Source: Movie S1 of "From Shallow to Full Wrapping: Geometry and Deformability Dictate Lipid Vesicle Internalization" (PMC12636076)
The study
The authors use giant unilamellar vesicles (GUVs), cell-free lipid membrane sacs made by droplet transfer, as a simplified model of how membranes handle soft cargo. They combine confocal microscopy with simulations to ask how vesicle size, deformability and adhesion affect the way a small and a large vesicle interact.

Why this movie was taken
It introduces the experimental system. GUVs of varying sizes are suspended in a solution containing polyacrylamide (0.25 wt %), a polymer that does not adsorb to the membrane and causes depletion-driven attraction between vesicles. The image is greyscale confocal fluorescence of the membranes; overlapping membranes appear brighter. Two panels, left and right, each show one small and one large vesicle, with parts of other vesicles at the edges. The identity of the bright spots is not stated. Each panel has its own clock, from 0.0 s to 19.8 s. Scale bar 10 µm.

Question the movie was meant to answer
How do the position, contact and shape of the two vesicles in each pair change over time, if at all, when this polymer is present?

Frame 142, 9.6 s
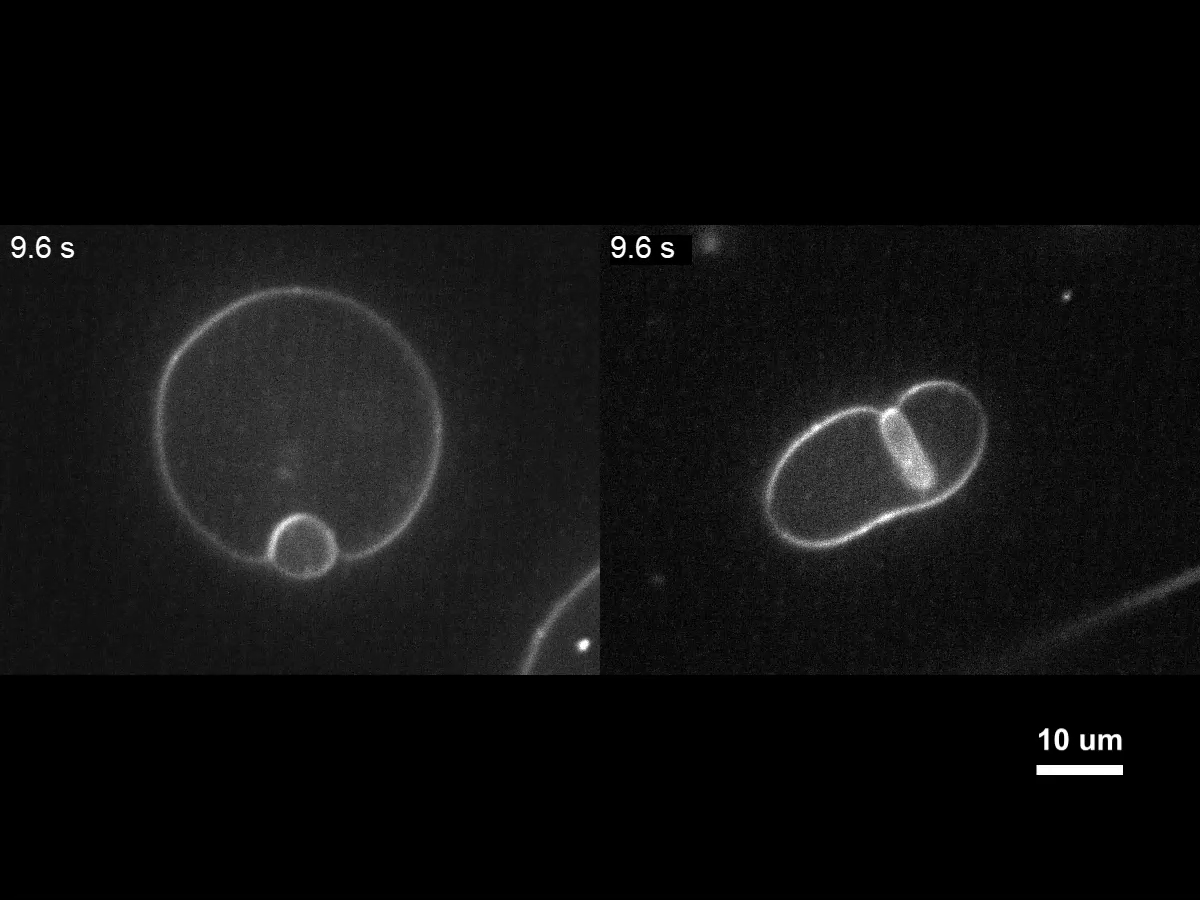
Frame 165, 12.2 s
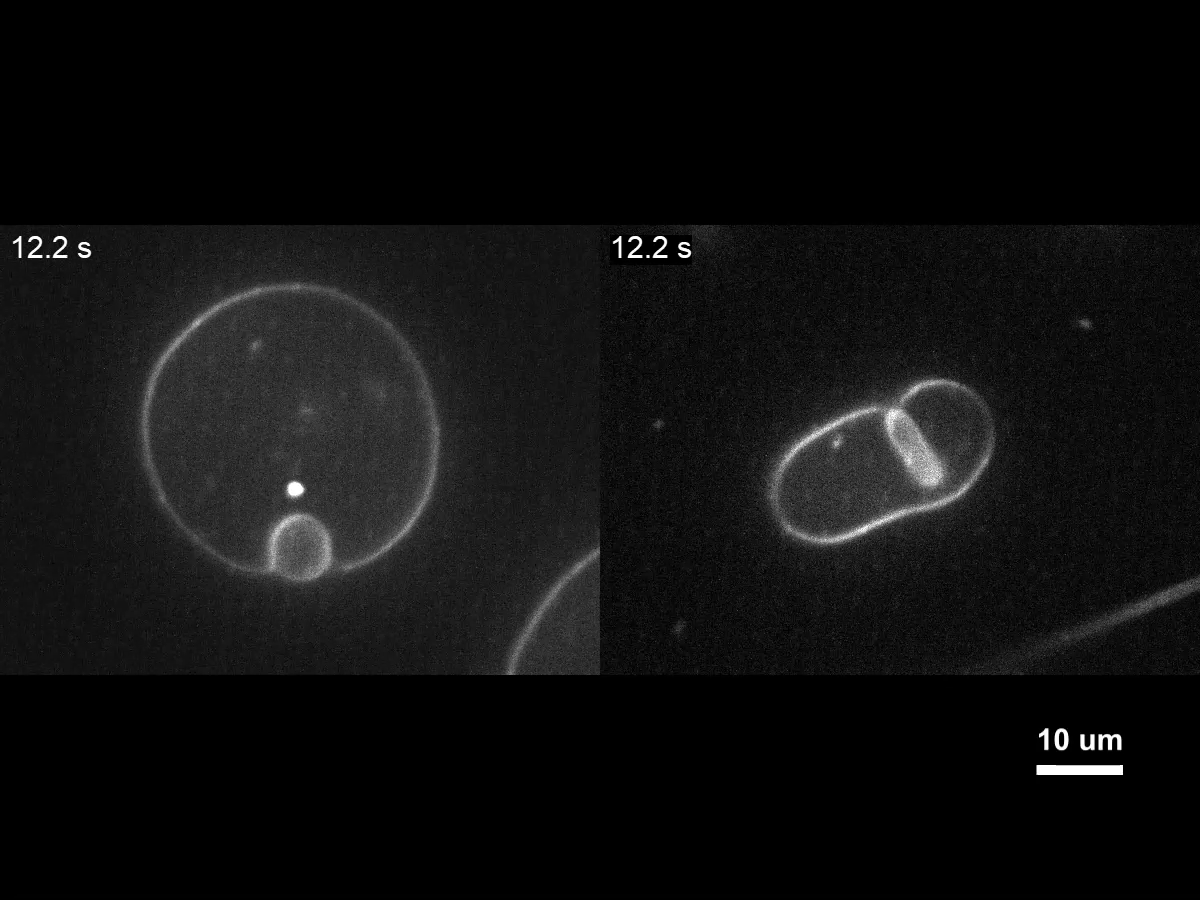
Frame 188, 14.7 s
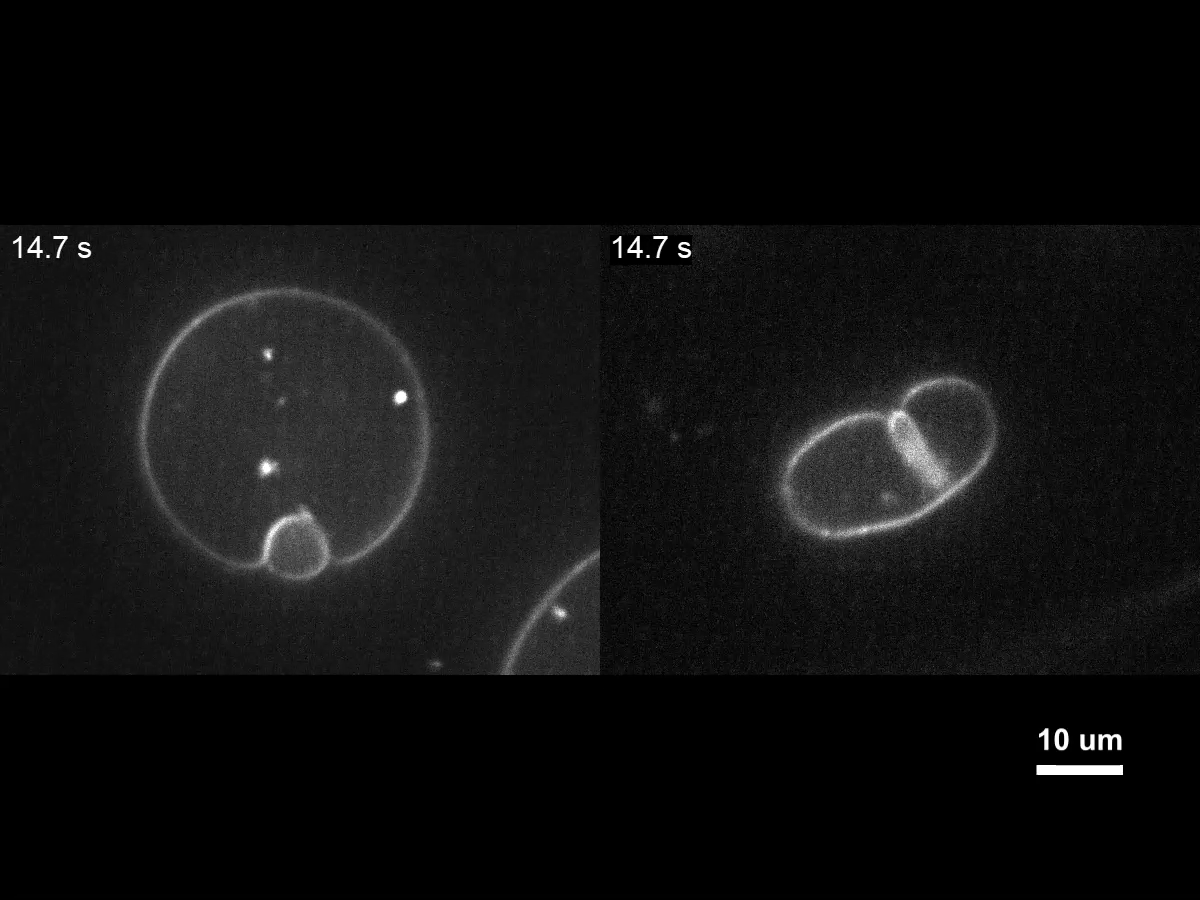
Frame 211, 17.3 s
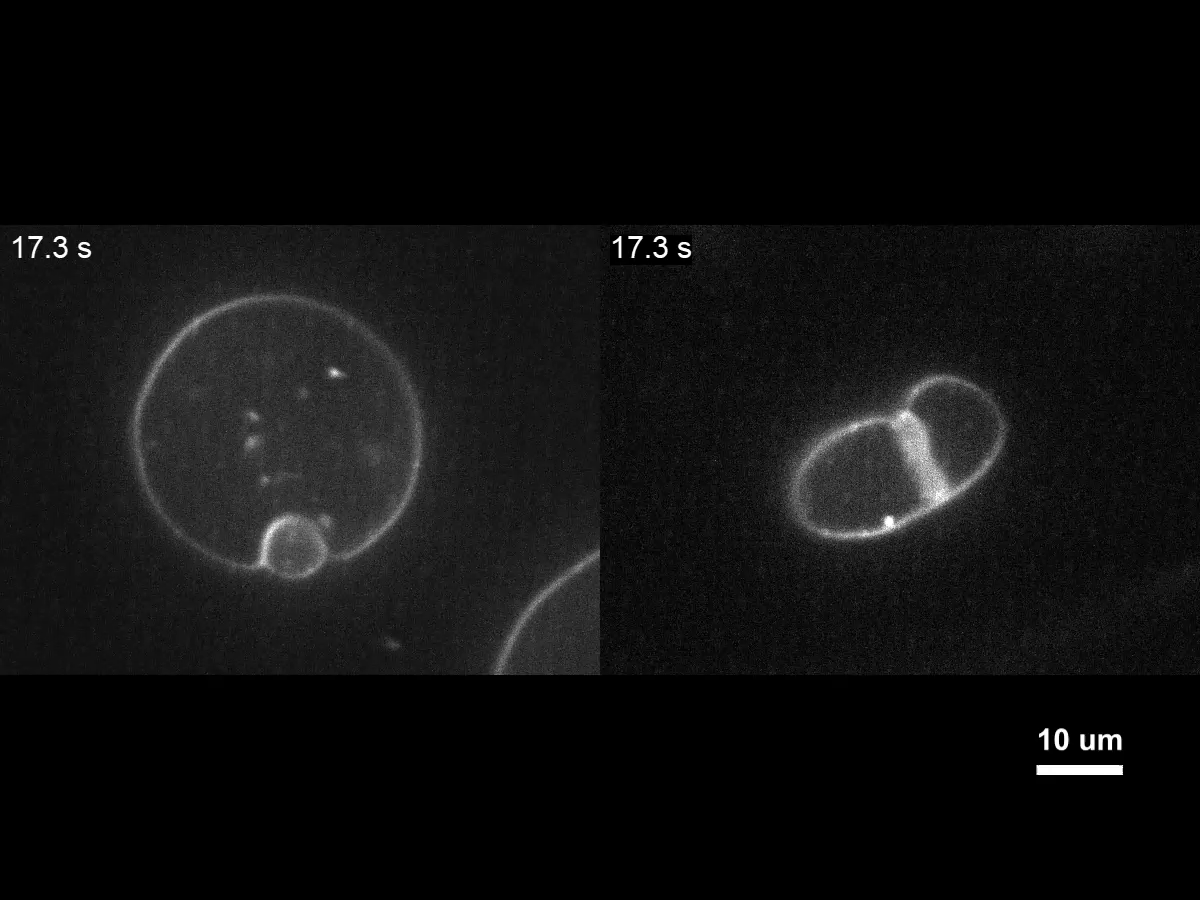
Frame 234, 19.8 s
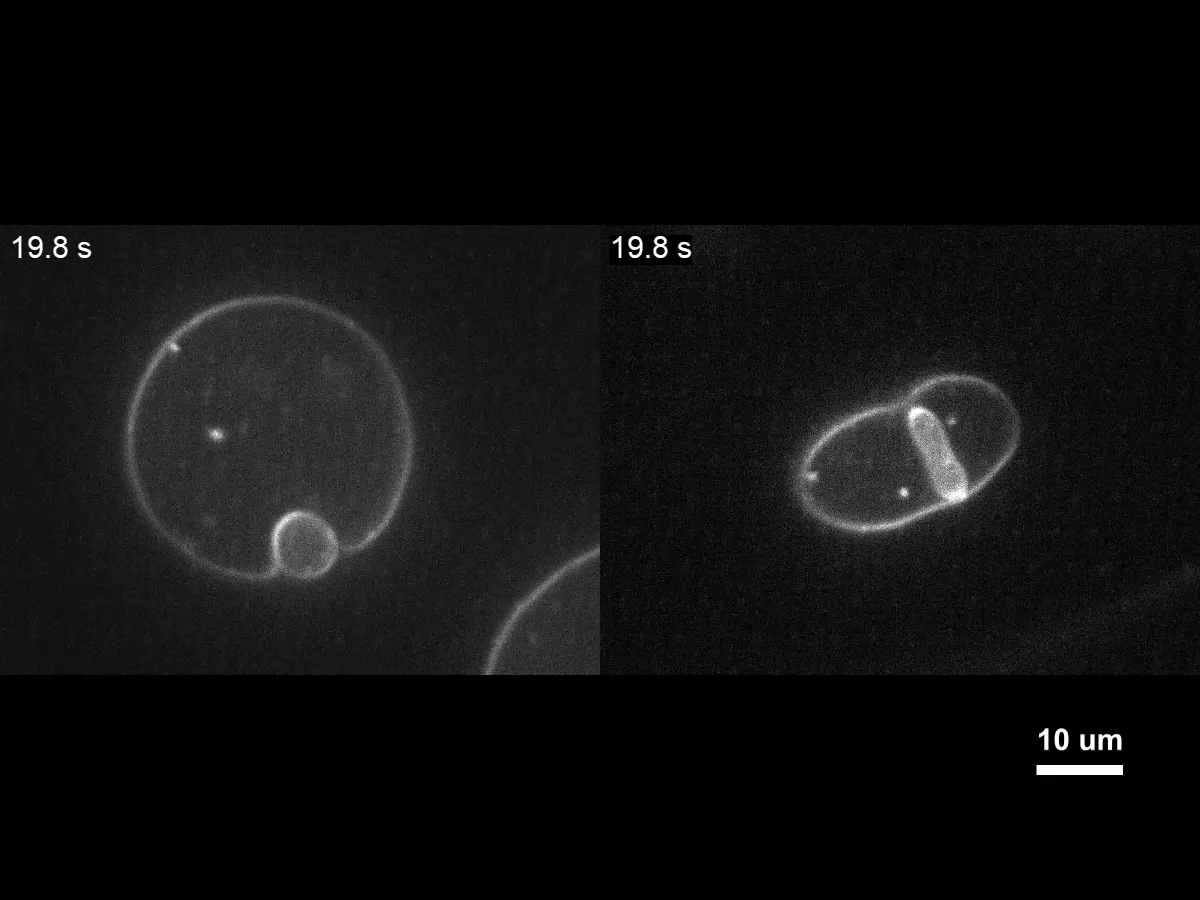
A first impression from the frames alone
The engulfed vesicle spans the host like a septum, and its deep end repeatedly meets the opposite host membrane. Seen: near 16.4-17.3 s and again by 19.2-19.8 s the enclosed body runs from the notch to the opposite flank, with bright overlap where its deep end meets the host outline (clearest at 17.0 and 19.8 s). Known: depletion by polymer outside should not act between two surfaces facing the host lumen. Inference: chance overlap in projection or confinement of a body about as long as the host is wide is likeliest. A lumen-side attraction, polymer inside the host, or the first step toward hemifusion or a channel through the host would be unexpected and is not described in the background.

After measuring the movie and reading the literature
Swallowed vesicle bridges its host, touches far wall
In one vesicle pair, a swallowed sausage-shaped vesicle nearly as long as its host is wide came up against the host's far wall for about a second and then again at another place, most likely because it fits closely, although weak sticking was not ruled out.

In the right-hand pair a dumbbell-shaped small vesicle is swallowed end-on and then lies across its larger host like a partition. The first reader saw its inner end meet the host's far wall late in the movie. That is confirmed for this one vesicle. Near contact is seen in 18 of 47 frames from 188 to 234, in no frame of 46 from 142 to 187, and briefly at 133-134. There are two sustained late touches, of 9 and 6 frames. Where a gap is visible, the same measurement resolves it in 98% of frames.

What cannot be tested comes first. There is one focal plane, one dye and no assay for polymer inside the host, so true contact, sticking and lipid mixing are all untested. Some tip pixels clip, so membrane layers cannot be counted.

The commonest explanation is a close fit. The free vesicle was 10.8-11.9 µm long and the notch-to-wall distance is 13-14 µm, leaving little room for a tilting, sliding body. The touches end and recur at sites about 2 µm apart, the tip goes out of focus between them, and the Methods give a host interior without polymer.

Several measurements do not favour this reading. In the longer touch the tip was steadier along the wall than in all 46 comparison windows, which overlap heavily; in the second touch it was not unusual. The second touch occurred when the host was deepest, 14.1 µm against 13.9 µm without contact, and at frame 234 the near end hangs clear of the notch. So the body is not simply wedged. Neither notch-to-wall depth nor in-plane tilt predicts the gap. The wall's bow is slightly lower in one touch and slightly higher in the other. I therefore put close fit at about 70% and a weak attraction from inside at about 15%; hemifusion is unlikely.

None of four other movies holds a swallowed vesicle long enough to reach the far wall, so nothing repeats and nothing is controlled. The paper shows deep-wrapped elongated vesicles perpendicular to the host, and its figure S1 shows that an inner vesicle can lie near a wall without polymer. Simulations at a planar membrane predict the same orientation. I found no description of the far-wall approach itself. It is a new instance of a known wrapped state, of modest interest; a fast volume scan would settle whether the tip is held.

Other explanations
1) Overlap by blur with no physical contact: not separable from the main account in one plane; against it, the bright cap lies on the sharp wall line at 207, 231 and 234. 2) Weak lumen-side attraction, from polymer in the lumen or otherwise (about 15%): for, the steady tip in touch 1 and the far end resting on the wall with slack at the notch at 234; against, polymer-free interior in Methods, contact lost after about 1 s, touch 2 not steady, wall not consistently drawn in. Untested here. 3) Hemifusion or a channel (about 2%): the tip separates after contacts and no neck is seen; lipid or content mixing cannot be tested with one dye. 4) Wedged strut that stretches the host (about 5%): against, slack at 234 and no deeper host in touch 1; the deeper host in touch 2 would fit. 5) Remainder, about 8%: drift, flow or settling pressing the body to one side; untested.

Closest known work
PMC12636076 (source, opened): same system, perpendicular deep-wrapped prolates; far-wall approach not described. PMC9933614 (opened, passages around search words): simulated soft nonspherical vesicles, deep-wrapped prolate in 'rocket' orientation at a planar membrane; same orientation, no opposite wall. What is left as new: the far-wall approach of one long soft cargo. PMC11025115 (opened by keyword only, no match): rods and GUVs. Abstracts only: PMC10214445 (dumbbell colloids and GUVs), PMC11187966 (condensates and photoswitchable GUVs).

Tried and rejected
First axis finder unstable, replaced. Half-level gap replaced by peak separation. Layer counting by brightness dropped because of clipping. Free length of 13-15 µm from a mask withdrawn; line profiles give 10.8-11.9 µm. Host chord of about 15 µm from the filled mask withdrawn because it bridges the notch; direct value 13-14 µm. Tip steps of 0.02 versus 0.40 µm on a 3-degree grid withdrawn; with a finer tip centroid, 0.12 (13 steps) versus 0.17 µm (67 steps). My earlier claim that confinement was 85% likely was lowered.

